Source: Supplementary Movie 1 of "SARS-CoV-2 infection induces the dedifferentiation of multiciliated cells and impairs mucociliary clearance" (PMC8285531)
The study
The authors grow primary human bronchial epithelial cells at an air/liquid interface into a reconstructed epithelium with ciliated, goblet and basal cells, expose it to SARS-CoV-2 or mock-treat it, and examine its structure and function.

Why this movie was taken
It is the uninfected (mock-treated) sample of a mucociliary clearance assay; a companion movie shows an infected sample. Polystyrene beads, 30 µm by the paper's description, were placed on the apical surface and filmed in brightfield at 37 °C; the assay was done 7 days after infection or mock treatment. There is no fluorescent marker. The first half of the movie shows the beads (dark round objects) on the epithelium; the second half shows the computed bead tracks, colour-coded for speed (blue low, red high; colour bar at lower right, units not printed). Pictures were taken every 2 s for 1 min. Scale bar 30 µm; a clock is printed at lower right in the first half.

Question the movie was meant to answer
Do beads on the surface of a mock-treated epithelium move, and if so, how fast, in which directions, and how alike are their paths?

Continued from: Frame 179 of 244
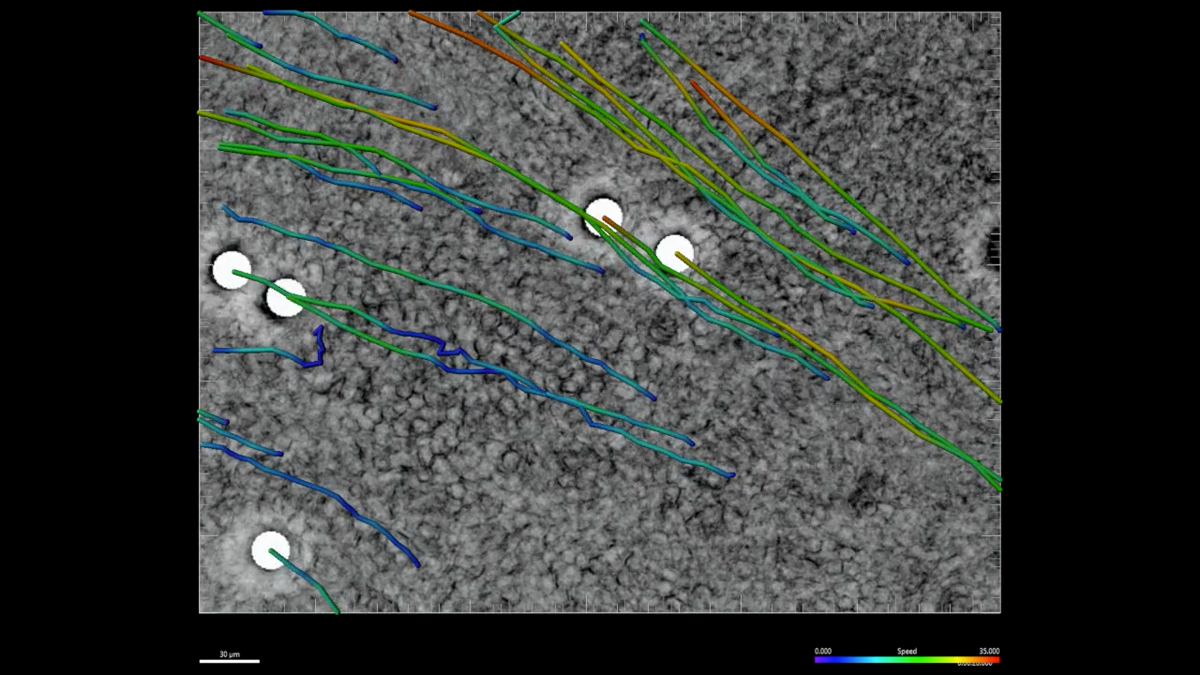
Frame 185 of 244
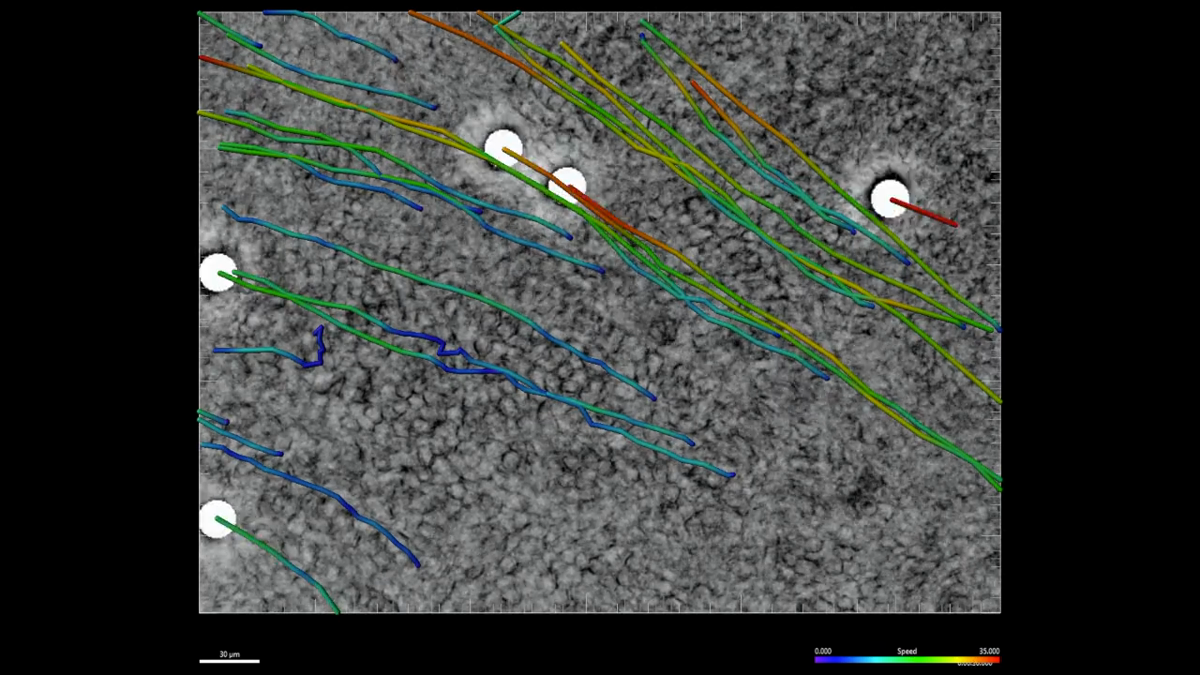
The epithelium again carries its quick-lane cargo at about 30 µm/s over two clock seconds, and the tracks now show that this gain is not fixed to place. The crossing pair lies almost on the middle pair's earlier paths, where those beads ran at about 18–25 µm/s, so those cells now move cargo roughly a third to a half faster. This weakens frame 94's suggestion that the beads simply entered better-aligned cilia; faster beating, thinner mucus or lighter load remain possible.

The lower-left bead holds about 15–16 µm/s, up from 11–12, while the remaining slow-pair bead stays at 17–20 as its partner exits, so the gains remain unequal.

In the crossing pair, the leader holds about 30 µm/s while the follower quickens to about 33, closing the gap from about 41 to 37–38 µm. Both elastic mucus and uneven flow would do this. The new bead from upstream covers about 30–35 µm in each second on a flatter heading than older neighbouring paths, so local flow direction may also drift.

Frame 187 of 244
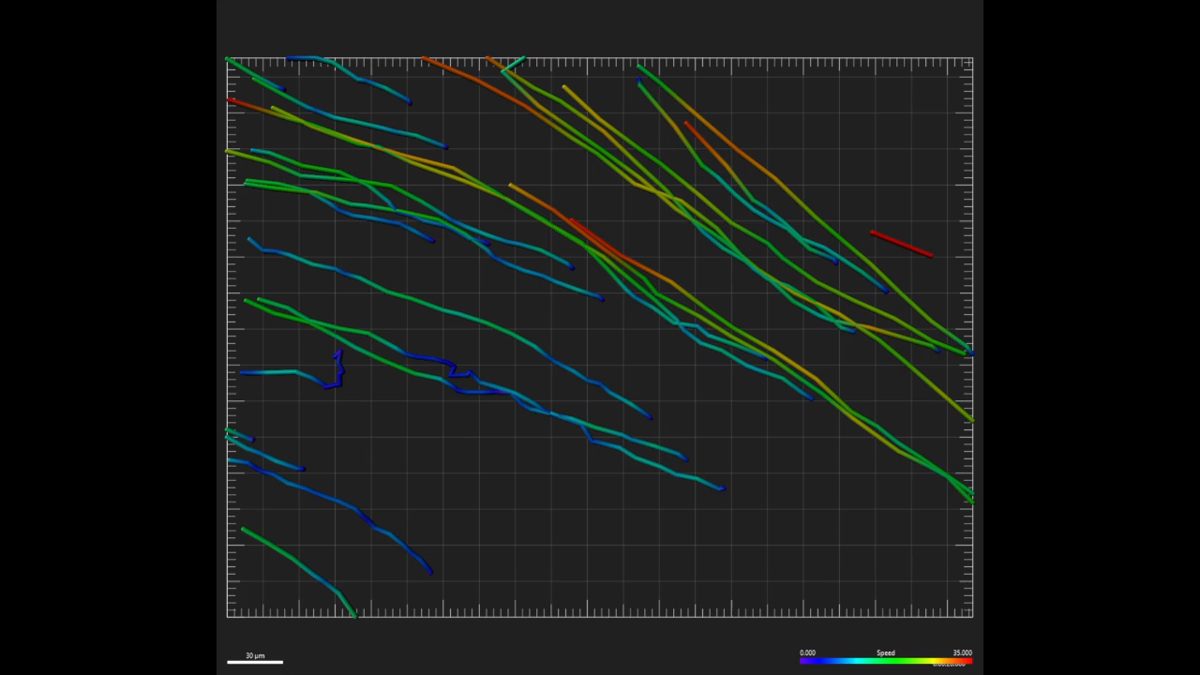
The view adds no new motion: the cells and bead discs are hidden rather than lost, and every track ends where it did before. Seen together, the paths show an epithelium whose ciliated cells share one transport direction over about 400 µm but drive it at very different rates. Nearly all paths run up and to the left without loops. They stay steep, about 40°, in the upper right lanes, flatten to 15–20° toward the upper left, and steepen again to roughly 30–40° in the lower left corner. The upper streams therefore fan apart gently while the lower left ones bend back toward the rest, probably following slowly changing ciliary alignment or the shape of the mucus layer.

Rated speeds rise from roughly 5–15 in the lower left to 20–35 in the upper right, although late beads in the quick lanes inflate this contrast. The solitary hairpin remains the only clear departure from the shared direction, apart from the slow pair leader's small kink. The empty lower right corner means no bead sampled those cells, not that their cilia were idle.

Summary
In airway epithelium generally, multiciliated cells beat in a shared direction and move liquid and the mucus secreted by goblet cells, along with trapped particles. Here cilia and mucus are unresolved, so the beads report their combined effect. At 0 s, an intact mock-treated epithelium carried about twenty beads, many in pairs or rows about one bead diameter (30 µm) apart and so probably touching. Over the first 7 s, it moved most of them up and left at roughly 7–15 µm/s over a stationary pavement. From about 8–9 s, headings swung about 15° steeper and back, and transport quickened unevenly, reaching about 30 µm/s in the upper right lanes. Shear between lanes pulled a row of three apart; its slow pair crept at about 3–7 µm/s until about 22 s, then sped up to 16–20. By 30 s, one original bead remained at the edge beside four later arrivals, and the cells looked unchanged. The replay added tracks to the same events. Near 1, 4, 8, 13, 18, 22 and 27 s, beads in every lane moved about half as far as usual, and less still at 1 s; uneven picture spacing is the simplest cause. All times and speeds use the printed clock. The 31 distinct pictures fit one every 2 s for 1 min, so true speeds are probably half.

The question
Yes. Every bead followed for more than a moment moved, and none stayed stuck. Most travelled at about 5–25 µm/s, with extremes of about 3 and 35 (or half these, given the timing conflict). Paths are much alike in direction: nearly all run up and left, about 40° above the left-pointing axis at upper right, 15–20° toward the upper left and 30–40° at lower left. One slow bead made a hairpin before joining the stream. Speeds are far less alike. For contrast, four measurable beads in the companion infected movie moved at most about 11 µm over as many pictures. The movie answers clearly for movement and direction, partly for absolute speed. Frames 1, 23 and 94 show clearance; 125 and 187 show tracks, with a few linking errors. One patch per condition cannot show sample variation.

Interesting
First, in the upper and middle lanes the same cells carried later beads faster. Leaving out the shared short steps, speed at matched places rose from about 14 µm/s in the first 7 s to about 23 later. Most of the gain came by 12 s; lanes then held near 25, with a late rise to about 33 in one. A lower-left lane gained nothing. Beating, mucus or load may have changed. I am fairly sure of the speed-up, unsure of its cause. Timestamped high-speed imaging of cilia, with different bead numbers, would test this.

Second, the slow pair sped up together over different cells, about 30 µm apart. A shared mucus tether may have yielded, mucus may have thinned locally, or touching beads may have dragged each other. The release is clear; the tether is a guess. Labelled mucins and single, well-separated beads would test it. Washing mucus away is a less clean test over days, because cultured cilia then lose their coordination (PMC7242329).

Third, lanes about 30–40 µm apart differed up to threefold in speed while sharing a direction. In washed human airways, flow is correlated over only about 23 µm, near the spacing of ciliated patches (PMC11092836), so patchy ciliation is a candidate, beside alignment or mucus thickness. The difference is clear, but whether lanes are fixed is doubtful. Repeated tracking of small beads, followed by staining for cilia, basal-body orientation and mucins in the same field, would separate these.

